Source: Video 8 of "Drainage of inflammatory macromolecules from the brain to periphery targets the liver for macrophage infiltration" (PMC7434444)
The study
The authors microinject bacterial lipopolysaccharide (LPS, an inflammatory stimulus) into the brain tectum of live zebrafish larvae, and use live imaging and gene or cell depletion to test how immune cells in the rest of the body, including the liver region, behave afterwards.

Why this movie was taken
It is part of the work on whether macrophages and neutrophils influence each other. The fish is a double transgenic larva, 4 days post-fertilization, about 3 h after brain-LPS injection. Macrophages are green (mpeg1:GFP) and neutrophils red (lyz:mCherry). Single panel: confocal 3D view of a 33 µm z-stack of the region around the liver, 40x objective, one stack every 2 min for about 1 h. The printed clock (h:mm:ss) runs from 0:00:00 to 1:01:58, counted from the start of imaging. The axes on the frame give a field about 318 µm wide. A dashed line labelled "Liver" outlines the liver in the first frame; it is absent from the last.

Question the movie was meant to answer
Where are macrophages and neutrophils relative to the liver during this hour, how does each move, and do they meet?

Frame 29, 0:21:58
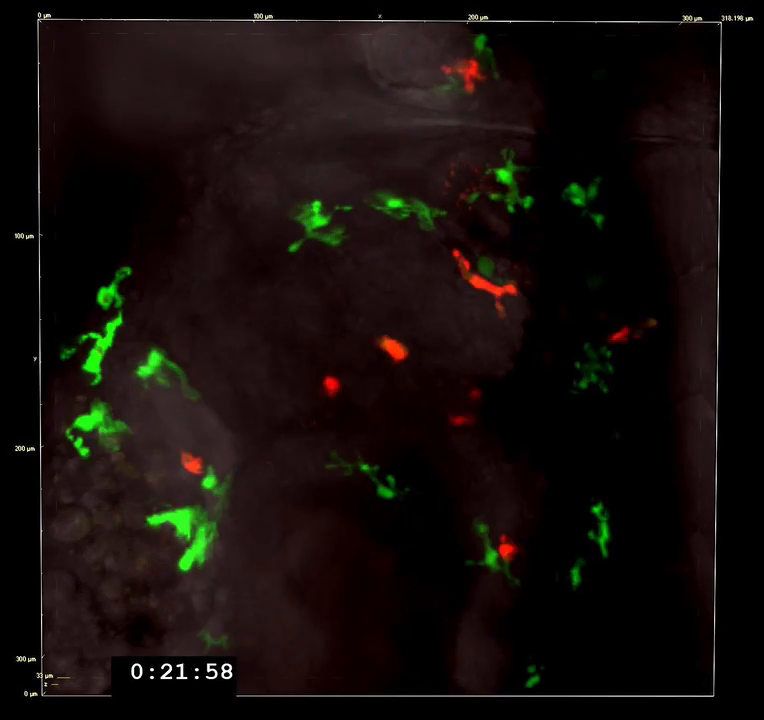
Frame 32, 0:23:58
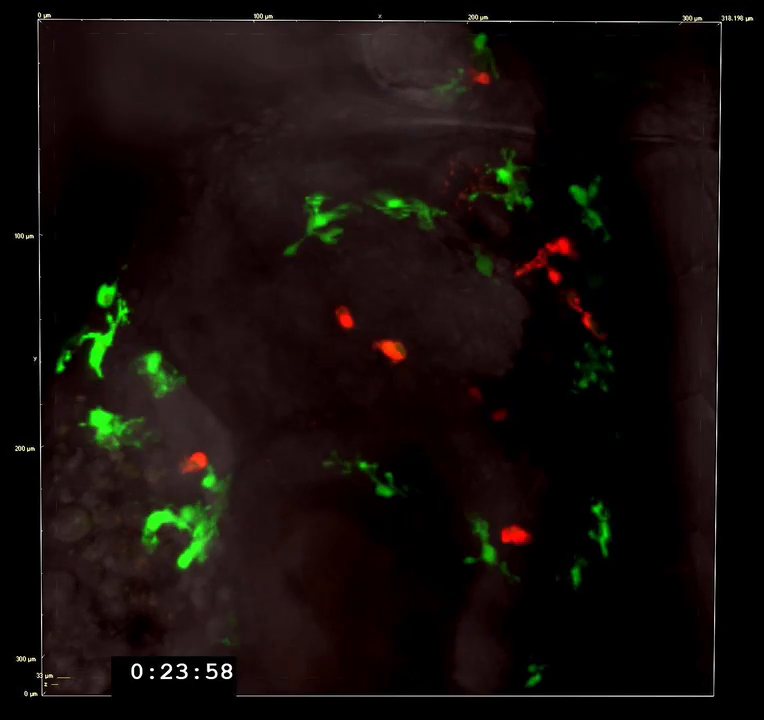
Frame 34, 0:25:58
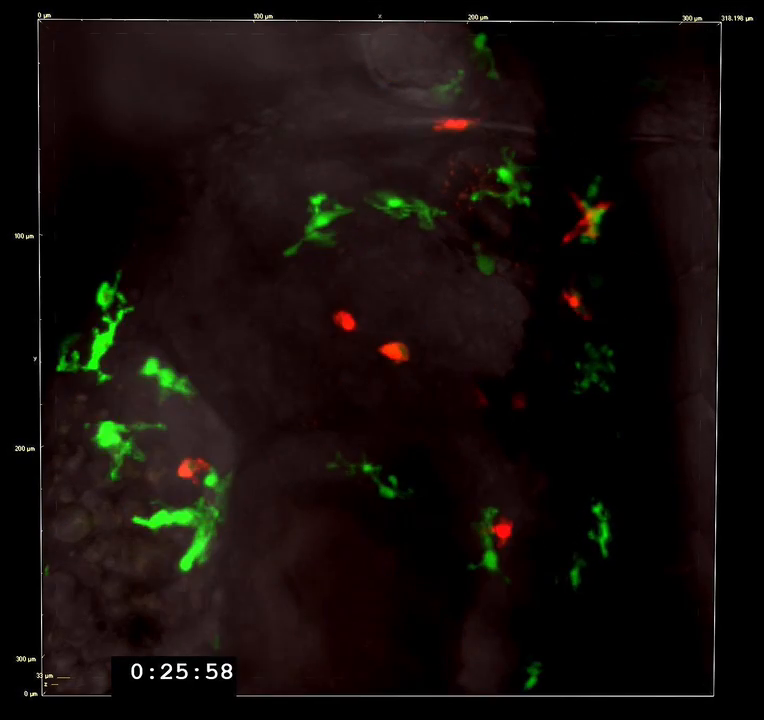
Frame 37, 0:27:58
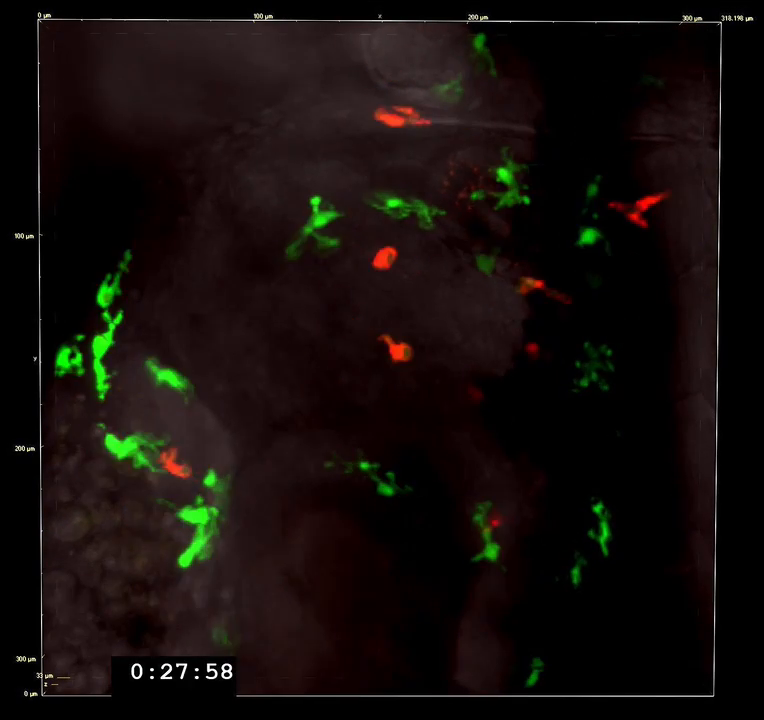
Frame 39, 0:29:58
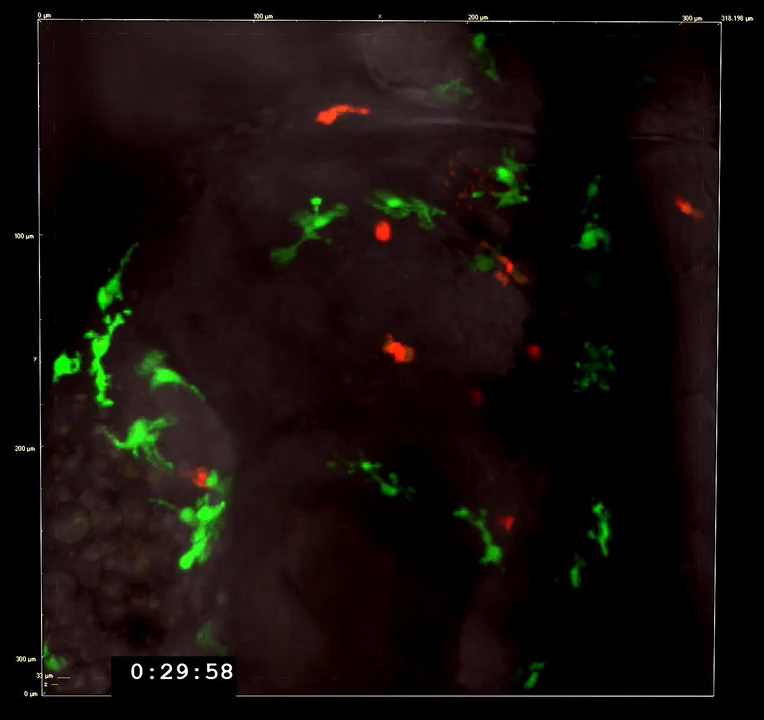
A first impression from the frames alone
A rounded neutrophil crosses the liver outline in hops, unlike the branched crawlers. A rounded mCherry cell appears at 0:21:58. A rounded or oval one lies about 32 µm away at 0:23:58, stays at 0:25:58, is about 35 µm on at 0:27:58, shifts about 12 µm, stops beside the liver-margin macrophage and is gone at 0:33:58. It shows no fork or long tail in any sampled frame, while most other fast neutrophils elongate or branch. Abrupt arrival, stop-and-go hops, a round body and sudden loss fit transport and lodging within liver blood spaces better than tissue crawling. This would be a separate neutrophil traffic mode that the crawling description hides. Identity across hops is not certain.

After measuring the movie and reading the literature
A rounded neutrophil makes stops across the liver
One compact neutrophil, if it is one cell, is seen at four places across the liver outline over ten minutes and is then gone, which fits the paper's own statement that neutrophils mostly pass through the liver and does not show a separate way of travelling.

What cannot be tested comes first. No vessel marker is present with neutrophils, depth is collapsed, and stacks are two minutes apart, so neither position in a sinusoid nor dependence on blood flow can be checked. The evidence is one possible track in one fish.

The observation itself holds. A compact red cell is seen inside the liver outline in six independent stacks and is compact in 6 of 6. It steps 32.5, 1.4, 34.9, 12.7 and 2.1 µm, net 75 µm over 83.5 µm, while the central neutrophil barely moves. Tested sites are dark before arrival and after departure.

The claim of a separate traffic mode weakens on inspection. Elongated neutrophils in the same movie cover 26-34 µm per stack, so hop size does not set the cell apart. Nor is it the only compact cell that steps: a small compact object at the lower liver edge steps 18.4, 10.9 and 26.4 µm and then stays put, though it stretches once and may not be one object; the lower-right neutrophil is compact in 14 of 32 stacks with four compact steps above 9 µm. In the unstimulated Video 9, compact red bodies become stretched in later stacks. Shape at one instant is therefore a poor sign of a mode.

Both ends of the track are insecure. A dimming neutrophil at the liver's left edge vanishes one stack before the round cell appears, 68 µm away, which later hop speeds could cover. At the end, a stretched cell reaches close to where the round one had been, so either could be the survivor.

My best reading is a neutrophil passing through with stops, probably in or along blood spaces (0.55). Abrupt arrival and loss and a compact body support it, and the paper shows compact macrophages inside hepatic vessels after the same injection, an analogy only. Ten minutes in view argues against free flow. Crawling sampled in compact phases (0.3) and several cells in turn (0.15) remain.

The source already covers the biology: neutrophils 'often passing through', more than 80% circulating, classes plotted in Fig. 4j, and this very cell printed in Fig. 4l. Mouse work describes polarised and non-polarised neutrophils in liver sinusoids. What is left as new is one track's steps and shape, too little for a new mode. A vessel reporter with seconds-rate imaging would decide it.

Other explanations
(1) Ordinary crawling sampled in compact phases, 0.3. For: same step size, nearly straight path (net/path 0.90); in Video 9 compact red bodies become stretched in the next distinct stacks, e.g. (296,207) aspect 1.3 at f16 then (311,210) 3.6 at f20, and (360,206) 1.4 then (366,210) 2.1 and (371,212) 3.0 (f30-67, which is one paused time point, then f68, f69); the latter may be two bodies joined. Against: 6 of 6 stacks compact here. (2) Two or more circulating cells lodging in turn, 0.15. For: circulation is the majority class. Against: never two at once among the large interior ones, similar size and integrated red (36k-61k), consistent heading. (3) Identity swap at the end (a question on the loss, not a rival to 1-2): at f44 one streak reaches x=414 with a faint fragment at (399,218), near the lost cell at (379,233); total area fits one cell, so one of the two left and which is unsettled. (4) Origin as the left-edge neutrophil, dim at f24 (196,334), gone by f27, 68 µm from f29, about 17 µm/min, matching the hops; unproved, but it means the arrival need not be by blood. (5) Noise, drift, repeated frames: rejected.

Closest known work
Nearest: PMC7434444 (source, opened): same movie, neutrophils pass through the liver, classed circulating or transient. What is left: a description of one possible track's shape and steps. PMC10897202 (opened passages): mouse endotoxaemia, polarised and non-polarised neutrophils in liver sinusoids, polarised ones rolling and crawling; same shape mixture, different species. PMC4192594 (opened passages): neutrophils crawl and are retained in mouse skin capillaries; it cites CD44-dependent neutrophil retention in liver sinusoids. PMC7527534 (opened passages): rounded CD8 effector memory T cells move freely in liver vessels while amoeboid resident T cells crawl; same contrast, other cell type. PMC13245898 (opened passages): adult zebrafish heart, rounded low-motility and elongated motile neutrophils. PMC6328554 and PMC6998265 (opened passages): liver leukocyte imaging, no matching track in the passages read. PMC1550823 (search result only): leukocyte sticking in rat hepatic sinusoids in sepsis.

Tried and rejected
Drift and repeated frames as a cause. Threshold loss as the cause of disappearance. 'Only compact hopper in the movie': my own claim from a check, withdrawn after a check. A low-threshold residual test in a check failed because brightfield merged into one region; a check replaced it. Green/red ratio in the cell rises from 0.05 to about 0.2, but whether it encodes depth is unknown, so it was not used. Eight literature searches showed no zebrafish-liver paper with this track among the listed results.

